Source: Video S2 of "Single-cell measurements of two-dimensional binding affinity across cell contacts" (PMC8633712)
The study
The authors measure how strongly receptors on Jurkat T cells bind fluorescent ligands anchored to a glass-supported lipid bilayer that stands in for a second cell. The ligand is rat CD2 with a double histidine tag, which attaches to nickel-chelating lipids in the bilayer.

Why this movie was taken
It is a quality check of the bilayer, done before each experiment. No cells are described in it; the field is a bilayer carrying rat CD2 labelled with Alexa Fluor 647 at 300 molecules/µm². Single greyscale panel, total internal reflection fluorescence, 100× objective, 638 nm laser; brighter means more unbleached labelled rat CD2. In the protocol, laser light confined to a small area is raised in intensity for 3 s to bleach it, and the area is then followed for 45 frames. Images are 2 s apart. The file has 50 frames, so some are probably from before the bleach, but this is not stated. No clock is printed. Scale bar 8 µm.

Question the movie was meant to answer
Is the labelled protein on the bilayer laterally mobile, judged from how fluorescence in and around the bleached area behaves over time?

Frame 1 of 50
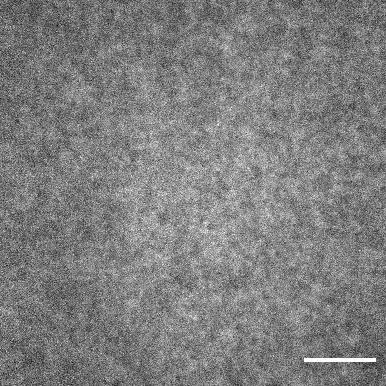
Rat CD2 here stands in for a ligand on the surface of a cell facing a T cell. Each labelled ectodomain is held by its double histidine tag on nickel-chelating lipids in a fluid bilayer, which normally rests on a thin water film above the glass. Long histidine tags are used because shorter ones let bound protein detach during an experiment [PMC8896763], so the protein ought to drift with its lipid anchors rather than exchange with solution. That mobility matters because receptors on a Jurkat cell can gather ligand into a contact, and bound and free ligand can equilibrate, only if the ligand diffuses in from the surrounding membrane. The coming bleach will destroy dye in one patch without removing protein, so later refilling would have to come from unbleached neighbours.

For now rat CD2 covers the whole field without a bleached patch, consistent with a pre-bleach state. At 300 molecules/µm², neighbours sit roughly 60 nm apart, too close to resolve, so the layer appears continuous, with no obvious large holes or bright aggregates. The brighter centre need not mean more protein there: the images appear to have been divided by a reference image, so the shading compares this moment with that reference. The fine mottling is probably noise plus chance variation in molecule number. Uniform coverage does not show mobility: immobile protein could look the same.

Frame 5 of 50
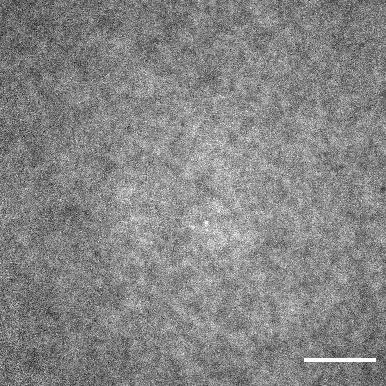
Rat CD2 remains close to a steady state: over these 8 s its layer shows no bleached patch and no loss of signal. Fluorescence instead rises by a few percent across the field, which bleaching or detachment of protein could not cause; a small change in laser power, focus or dye brightness is more likely. No net loss is therefore detectable, as expected if the double tag holds well, but the rise could mask a little bleaching, so the baseline is good to a few percent only.

The faint mottling differs in each 2 s image, which fits molecules reshuffling between snapshots. At about 1 µm²/s, a typical order for lipid-anchored proteins on such bilayers, a molecule would wander 2–3 µm in that time. Detector noise also changes every frame, so this only hints at mobility.

One tiny bright spot near the centre stays put, refining my earlier remark about aggregates; it is probably a small stuck cluster or a surface speck, and too little to indicate a sizeable immobile fraction. With 45 follow-up frames in the protocol, frame 5 is probably the last before the bleach.

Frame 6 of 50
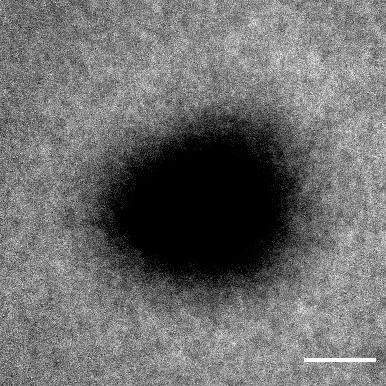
Rat CD2 in the middle of the field has just lost its fluorescence to the bleaching laser, confirming that frame 5 was the last pre-bleach image. The proteins are presumably still there at about the same density with their dye destroyed: the black patch, roughly 19 by 15 µm, would hold some 60,000 molecules. The stuck bright spot went dark too, so it probably carried dye. The display floor seems to lie well above zero signal, so even a remainder of a third or more of the surrounding level could look black; bleaching here need not be complete.

Rat CD2 around the patch is as bright as before, or a few percent brighter, leaving a large unbleached reservoir. The border fades over several micrometres. Molecules crossing it during the 3 s pulse could produce this, since at about 1 µm²/s they would wander 3–4 µm, but a laser spot with soft edges would look the same. One post-bleach frame cannot separate these. If the protein is mobile at that rate, the patch should begin refilling inward from its rim over tens of seconds; if immobile, the border should stay fixed.

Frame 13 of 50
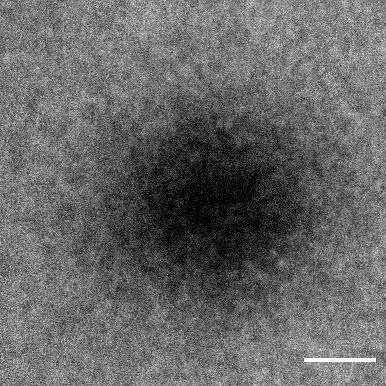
Rat CD2 is moving laterally through the bilayer: over these 14 s, unbleached molecules have wandered into the patch while bleached ones have wandered out. The rim refilled first, the black core shrank while its middle stayed black for the first 6 s or so, and the centre, farthest from the reservoir, became visibly fluorescent last. The edge has broadened into a shallow gradient, and protein beyond the original border has dimmed by a clear margin, as expected when dark molecules leave. The patch's irregular outline has also become rounder, as diffusion erases fine shape first.

Binding from solution or spontaneous dye recovery should brighten the whole patch at once and would not dim its neighbours, so neither is likely to dominate. The changing profile fits a diffusion coefficient of about 1.4–1.7 µm²/s. The centre is displayed at only about an eighth of the surrounding brightness, but the raised black level exaggerates the deficit; true recovery could be anywhere from a third to over a half. The border was not fixed, so much of the protein is mobile; the remaining deficit could be unfinished mixing or an immobile fraction.

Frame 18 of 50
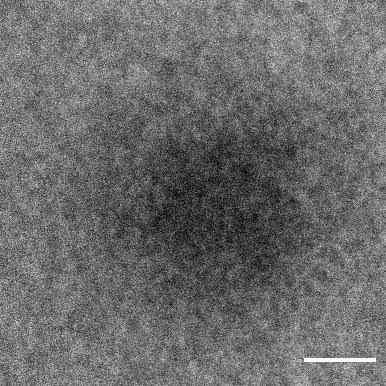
Unbleached rat CD2 keeps diffusing into the patch as bleached molecules disperse outward, so the two populations are mixing. Over these 10 s the black core has filled in and the centre is now displayed at a little under half the level of its surroundings. Because the black level hides part of the signal, the real level is probably half to two-thirds. The dip is both shallower and more diffuse, with its dim skirt merging into a slightly darker neighbourhood. That fits outward-moving bleached protein, though slow bleaching by the imaging light could contribute.

The spreading still fits diffusion at about 1.5–1.7 µm²/s. Each molecule wanders at random, so the net inflow should slow as the gradient flattens.

A stuck fraction would leave a dim patch with the original outline, but dividing by a reference image would hide such a patch if the reference contained it too. Its absence here therefore says little about a small immobile fraction. The stuck bright spot has not reappeared, as expected if its bleached dye cannot exchange.

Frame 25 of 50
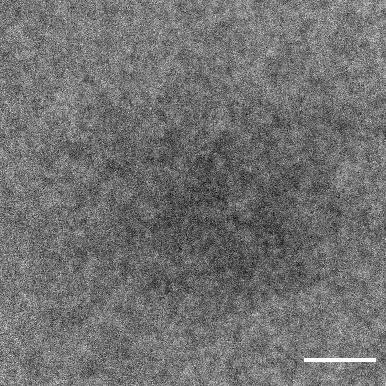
Rat CD2 is approaching an even mixture of bleached and fluorescent molecules. Over these 14 s, unbleached protein kept diffusing inward, leaving only a shallow, poorly bounded dip where the patch had been. The centre now shows about 70% of the surrounding signal, and with the hidden black level allowed for it has probably regained two-thirds to four-fifths of its pre-bleach share. At 38 s after the first post-bleach image, diffusion at about 1.6–1.8 µm²/s accounts for this without a second, slower population.

The small dark clumps inside the dip shift between images, so they do not mark fixed islands of stuck protein. The dip keeps widening rather than filling in place, which is what dispersal of mobile bleached protein predicts; a small immobile fraction remains possible.

Refilling a patch this wide within tens of seconds suggests that free ligand could be resupplied to a comparably sized T cell contact on a similar timescale, although receptor binding would slow its spread there.

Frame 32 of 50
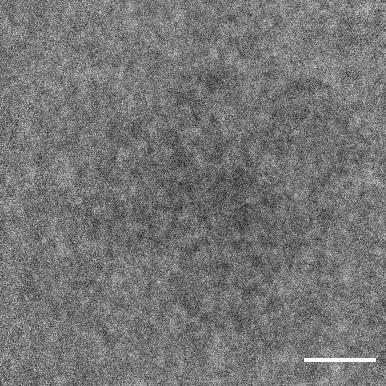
Rat CD2 is still mixing, but more slowly: over these 14 s the remaining dip became fainter and less sharply bounded, with no sudden step. Random movement produces this long tail because, as the gradient flattens, nearly as many fluorescent molecules leave the former patch as enter it. The centre now shows a little over four-fifths of the surrounding signal, up from about 70% at the last note, and it has probably regained three-quarters or more of its pre-bleach share.

The bleached dye amounts to roughly a sixth of the dye in this field, so full mixing within the field alone would leave it noticeably dimmer; exchange with the much larger bilayer outside should dilute the bleached protein further. The faint deficit now extends beyond the original patch, which favours dispersing mobile protein over protein stuck in place. Unfinished diffusion can explain what remains. A small immobile fraction cannot be excluded from these images, because any fixed imprint also present in the reference would have been divided away.

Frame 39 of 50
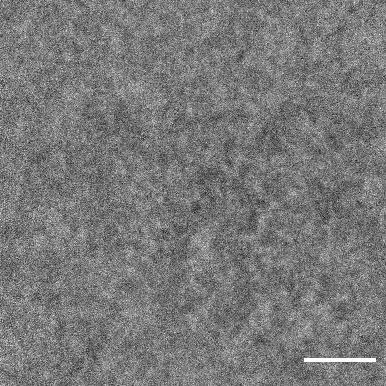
Rat CD2 is close to fully mixed, with only slow change over these 14 s. The former patch has faded further into its surroundings, leaving a faint dimness at and to one side of the centre that is barely distinguishable from the mottling. Such a slow finish is expected of diffusion: the centre rose from a little over four-fifths to about nine-tenths of the surrounding displayed signal, while diffusion at about 1.5–2 µm²/s predicts a true gain of only a few percent.

Local clumps continue to change from image to image, so the mottling does not mark stuck protein. One caution applies to how level the field looks. Each image compares protein fluorescence with a reference that may itself contain a leftover dip, so the bilayer can look more fully recovered than it is. The brighter centre before the bleach is what such a leftover would produce. Measured against that pre-bleach state, the centre has probably regained about 80–88% of its share.

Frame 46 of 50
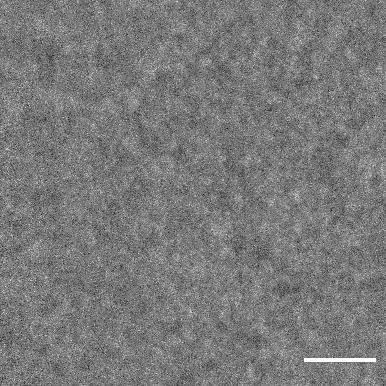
Rat CD2 has reached a state in which the former bleached patch no longer stands out: over these 14 s its last faint dimness merged into mottling that changes from image to image. Individual molecules presumably keep diffusing as fast as before, but nearly equal exchange of bleached and fluorescent protein leaves little net change to see. The evenness is partly imposed, however. The mottling softens abruptly in the last two images, too suddenly for diffusion, as happens when images are divided by an average that includes them; any dip still present in that average has been cancelled.

At 80 s after the first post-bleach image, diffusion at about 1.5–2 µm²/s still predicts a deficit of roughly 11–20% at the centre. Such a deficit could exist here unseen, so the level field does not call for faster diffusion. It also cannot show that no stuck protein remains. The pre-bleach images are the better guide: relative to its surroundings the centre was then about a tenth or so brighter than now, so most of the bleached signal has come back, but not all.

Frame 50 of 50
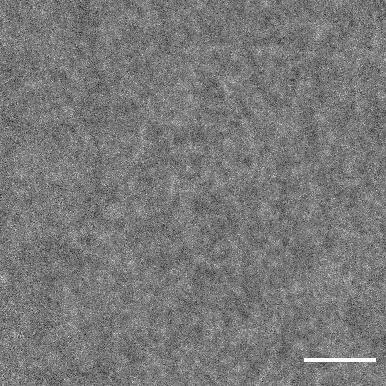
Rat CD2 did not visibly change over these last 8 s: its fluorescence stays even across the field, and the former patch cannot be picked out. The mottling differs in each image without building in any direction, so no net movement can be seen. That suits continued diffusion of an almost fully mixed population, but these images appear to be divided by their own average, so a lasting dip or fixed imprint would be invisible in them.

The evidence for mobility is the earlier refilling from the rim inward, with dimming of the neighbours, at a rate that fits about 1.5–2 µm²/s. The evidence for completeness comes from comparison with the pre-bleach images: 80–88 s after the first post-bleach image, the centre has regained roughly 84–91% of its share relative to the surroundings. Unfinished diffusion predicts much of that shortfall, and the pre-bleach excess fades smoothly outward with no sharp edge at the patch border. Most of the ligand is therefore laterally mobile and this bilayer probably passes the check; an immobile fraction of several percent is not excluded. With no cells here, recruitment of ligand by receptors remains an expectation, not something the movie shows.

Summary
Rat CD2, held by its double histidine tag on nickel-chelating lipids, forms a two-dimensional layer of ligand standing in for a T cell's partner surface. Over 8 s before the bleach (frames 1–5) labelled protein covered the field without gaps and its signal rose by a few percent. In frame 6 the laser had bleached a patch that appears black over roughly 19 by 15 µm, presumably leaving the proteins in place. Unbleached molecules then diffused in while bleached ones wandered out. Counted from that first post-bleach image, the rim refilled first, the outline rounded off, and by 14 s (frame 13) the centre was dimly fluorescent. By 24 s (frame 18) the centre was displayed at just under half the surrounding signal, by 38 s (frame 25) at about 70%, and by 66 s (frame 39) at about nine-tenths. Net exchange slowed as the gradient flattened, and the patch could not be picked out from 80 to 88 s (frames 46–50). A diffusion coefficient of about 1.5–2 µm²/s fits this course better than 1 µm²/s.

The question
Yes, the labelled rat CD2 is laterally mobile. Frame 6 shows the bleached patch, and frames 13 and 18 show it refilling from the rim inward while its edge spreads and the neighbourhood dims. That pattern indicates exchange within the bilayer, since rebinding from solution or dye recovery should brighten the whole patch together. How complete the recovery is must be judged against the pre-bleach images, because the movie appears to be divided by the average of its last six images, which makes the final field level whatever remains in it. By that comparison the centre regained roughly 84–91% of its share, and unfinished diffusion predicts much of the shortfall. Most molecules therefore move; an immobile fraction of several percent cannot be excluded. The range is wide because the display's black level, probably a third or more of the surrounding signal, is not known.

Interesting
1. The centre looks brighter than its surroundings before the bleach, yet level at the end. In images divided by a late average, that brightness is the mark of a deficit still present at the end: unfinished diffusion, a few percent of immobile protein, or faster imaging bleaching where the light is strongest. The excess fades smoothly outward without an edge at the patch border, which favours dispersed bleached protein. Confidence is high in the division, moderate in the explanation. Undivided images, longer follow-up and an unbleached control would separate these.

2. The dip drifts slightly off-centre: its fitted middle lies about 1 µm to one side of the original patch by frames 21–27, and further in the faint late images. Slow bilayer flow, the patch's uneven starting shape or the leftover dip in the reference could cause this. Confidence is low. Tracking the dip in undivided images, bleaching elsewhere and tracking single molecules would test it.

3. A tiny bright spot stayed put before bleaching and did not visibly return. It may be a cluster of labelled protein stuck at a bilayer defect, or a dye-bearing speck. Confidence is moderate that it was immobile, low on its identity. A lipid dye, imidazole elution and a protein-free bilayer would help distinguish these.

